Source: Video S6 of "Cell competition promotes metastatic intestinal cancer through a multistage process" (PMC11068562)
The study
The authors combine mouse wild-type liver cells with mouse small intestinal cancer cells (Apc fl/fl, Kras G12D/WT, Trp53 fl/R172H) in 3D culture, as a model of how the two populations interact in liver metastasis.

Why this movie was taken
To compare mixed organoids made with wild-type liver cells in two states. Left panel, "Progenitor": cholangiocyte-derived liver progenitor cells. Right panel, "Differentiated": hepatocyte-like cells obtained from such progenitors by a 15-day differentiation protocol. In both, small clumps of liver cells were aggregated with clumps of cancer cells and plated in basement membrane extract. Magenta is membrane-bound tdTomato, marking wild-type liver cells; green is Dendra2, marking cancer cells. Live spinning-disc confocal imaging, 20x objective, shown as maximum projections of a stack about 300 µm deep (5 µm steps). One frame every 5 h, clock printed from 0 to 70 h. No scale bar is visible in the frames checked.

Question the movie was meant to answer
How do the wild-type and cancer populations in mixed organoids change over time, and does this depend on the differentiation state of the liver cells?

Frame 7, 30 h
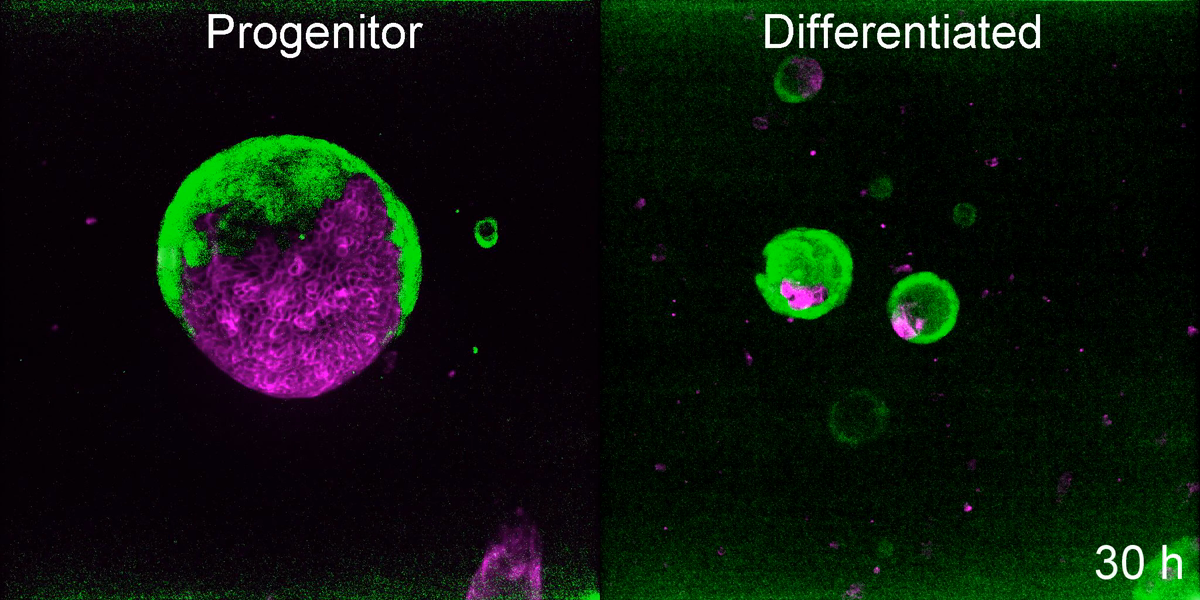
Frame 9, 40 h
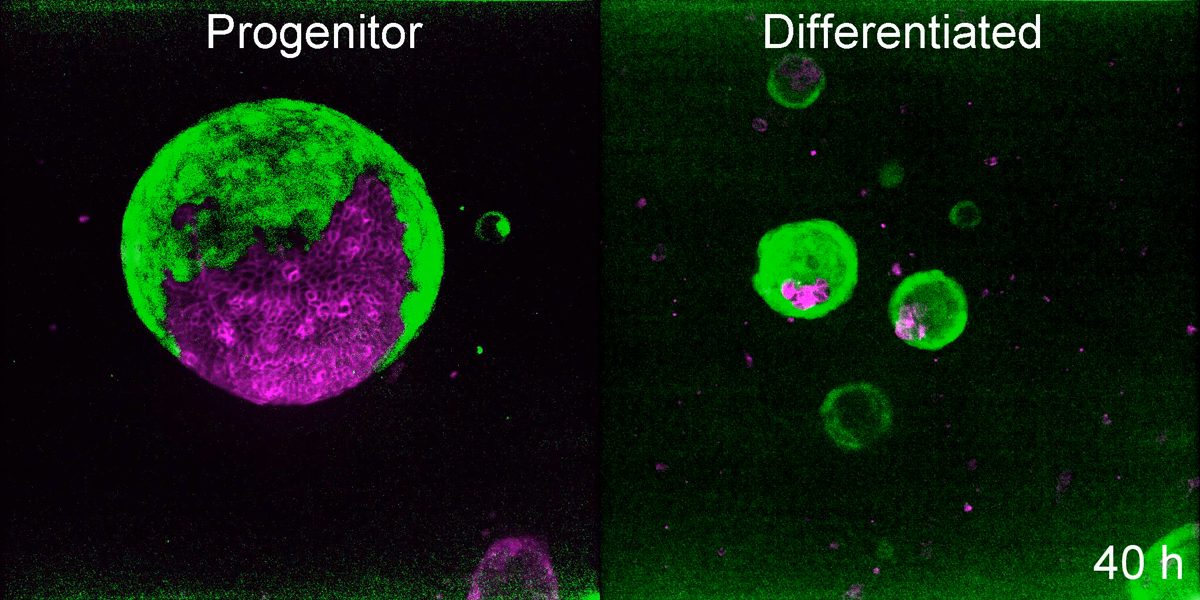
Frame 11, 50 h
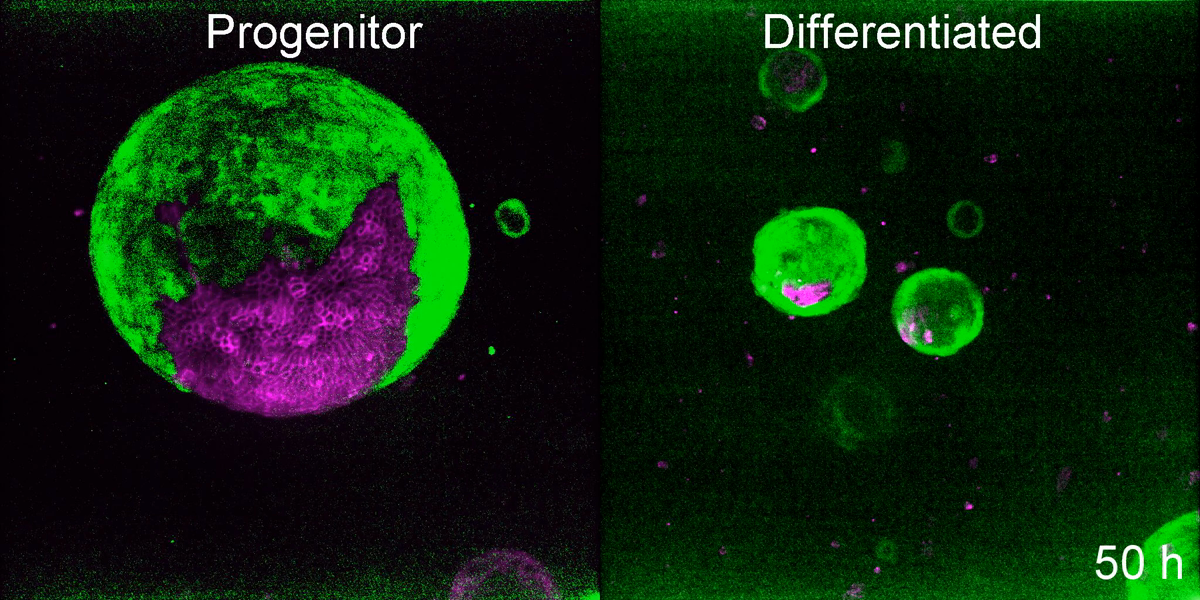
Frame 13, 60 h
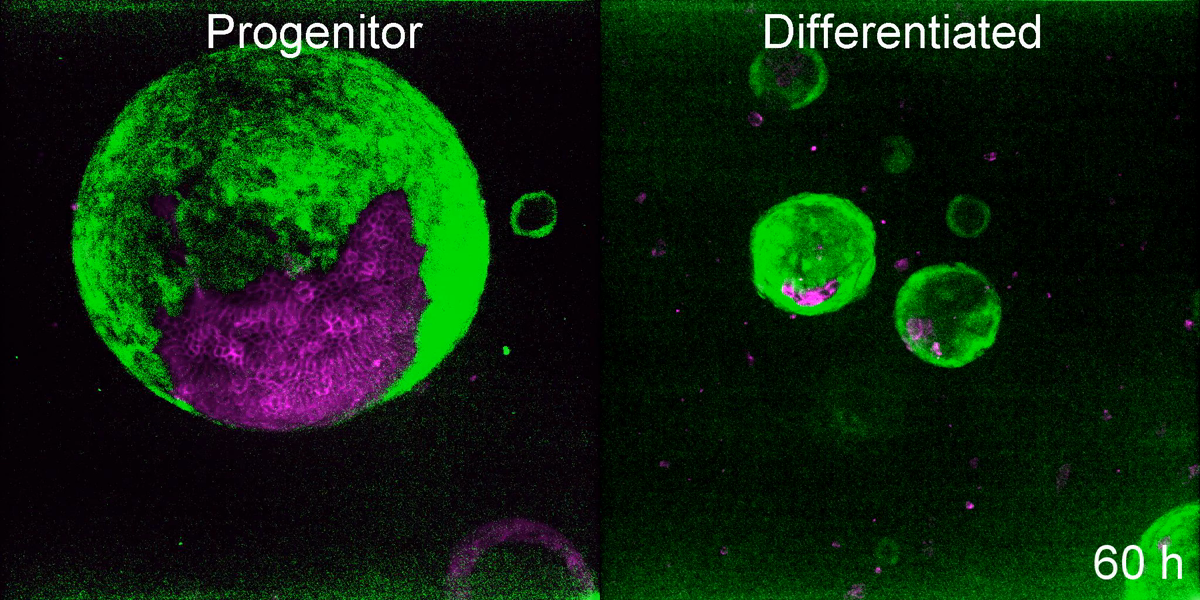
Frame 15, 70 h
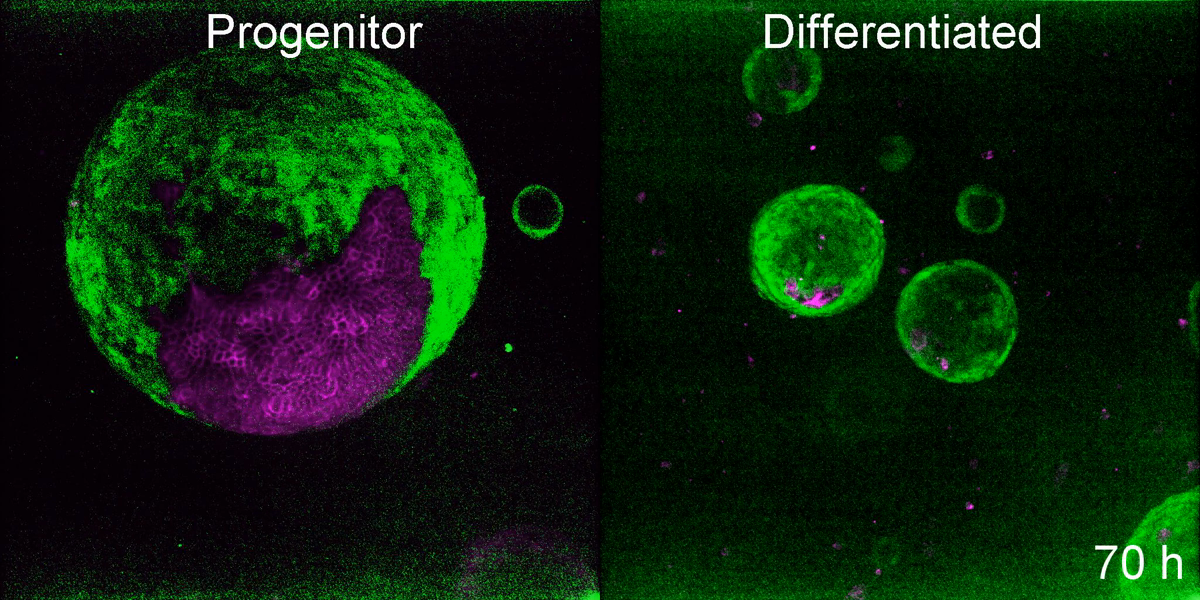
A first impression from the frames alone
Cancer cells do not fill the outpost's site even after its tdTomato fades. The isolated liver islet loses tdTomato signal from 40 to 70 h, but a sharply bounded patch with little Dendra2 stays in its place at about the same size. If its cells were simply killed and replaced, cancer cells would be expected to close over the space. A persistent exclusion zone suggests that thin or dim liver cells, or a residue such as matrix or a dead plug, still hold the ground. This weakens the reading that fading means elimination.

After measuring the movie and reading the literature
Trapped liver patch stays; its label remains
In one mixed organoid a small patch of normal liver cells keeps cancer cells out of its place for 40 hours, and it is no empty gap because the dimmed liver label still fills it at the end; whether the cells are alive was not tested.

What cannot be tested comes first: this movie has no nuclear or death marker and no z-sections, so whether the islet's cells are alive is inferred.

The hole the first reader saw is real. In one islet, in 9 of 9 frames from 30 to 70 h, Dendra2 inside is 7-12% of the surrounding level, and the gap stays at 506-799 pixels.

The puzzle depends on the liver label being gone, and in this islet it is not. At 70 h it measures 40.7, against 15.2 for the 99th percentile of cancer spots tested alike, and label spans the gap at 5 of 5 times sampled. The dimming is partly shared: the main sheet loses about a fifth and surrounding green nearly three quarters. But the islet dims more than the sheet, pure wild-type label does not fade, and thinning or depth is only my inference.

Nor is it simply an isolated outpost. A strand of label ties it to the main sheet. Tested against shifted lines, the strand is above background in every row to 50 h, in 47 of 49 rows at 60 h, and in 39 of 62 at 70 h. The islet is the tip of a peninsula drawn out as cancer grows, and it may be cut off by the end.

Some measurements go against me. Among 5 small liver fragments here, all stay dark in green at 70 h, yet 2 have label no higher than cancer background. For those two, a hole outlasting its label is possible; so are dim cancer cells, as 6 other spots in the sheet were equally dark. One arm of the islet partly fills. In mmc3, liver area falls from 26,370 to 7,755 pixels between 40 and 70 h, so cancer often does take liver ground. Only 1 of 3 other mixed movies, mmc4, clearly repeats the picture: a strand with 17, 22, 22 and 21 G1 nuclei at 38, 52, 66 and 78 h, although unlabelled dark area in it grows too.

The source paper largely covers this. It reports no evidence of extra death or extrusion in mixed progenitor organoids, and compaction with arrest instead. Figure 3H' zooms on the mmc4 strand, Figure S3D outlines small islands, Figure 4A' shows a strand with intact nuclei, and Figure 5E shows this islet without comment. The nearest outside work opened, on stem cells (PMC8443275), has corralled losers that die without arresting. The reader is right that fading is not elimination, but the authors do not claim that it is for progenitors. What is left is one islet's time course, its failing strand and two ambiguous dark spots.

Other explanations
1. Dead plug or matrix residue. For: excess dimming, slow area loss, 2 of 5 fragments dark with little label, dark slits in mmc4. Against: label about 3-4 times background at 70 h, no condensation or debris seen, source text finds no increased apoptosis or extrusion. Untested by any death marker. About 12% for the islet; open for the 2 small fragments.
2. Low-Dendra2 cancer cells. For: dark spots occur in pure cancer organoids, and 6 further dark spots passed the test in the cancer sheet at 70 h. Against, for the islet only: strong tdTomato coincides with the hole. About 2% for the islet; cannot be excluded for the 2 small fragments at 70 h, though both carried label above null at 50 h.
3. A thin cancer layer above or below, lost to projection or display threshold. A bright layer would show in a maximum projection; a dim one, late, is not excluded. About 5%.
4. Bleaching as the whole cause of fading. Against: pure wild-type centre tdTomato rises 91 to 113 over 30-70 h, though display and exposure may differ. Explains fading only, not the hole.

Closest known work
PMC11068562 (source, opened) is nearest: same system, persisting compacted and arrested progenitors, with strands and islands shown. Left as new: only this islet's time course, the stretching and late failure of its strand, and 2 small dark fragments with faded label.
PMC8443275 (opened, passages): variant stem cells corral wild-type cells into compressed islands; there the losers do not arrest and die by apoptosis.
PMC8278394 (not opened, abstract): same lab, intestine, wild-type cells eliminated by apoptosis.
PMC4848481 (not opened, abstract): compaction kills scribble-knockdown MDCK cells through p53.

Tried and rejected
Label gone from the islet: rejected. Truly isolated islet: rejected to 60 h, open at 70 h. My first strand width and ridge numbers had no null and used a maximum, which is biased up; a check replaces them. Bleaching: not supported by pure wild type. Islet-specific fading: sheet and green also dim, but the islet dims more than the sheet. A general rule that liver ground is never closed: rejected, since in mmc3 liver pixels fall from 26,370 at 40 h to 7,755 at 70 h, share 0.27 to 0.03 (rotation or projection may contribute), and the arm of this islet partly fills. All fragments keeping label: rejected, 3 of 5, one marginal. The differentiated panel shows liver remnants that shrink or fade; not measured.

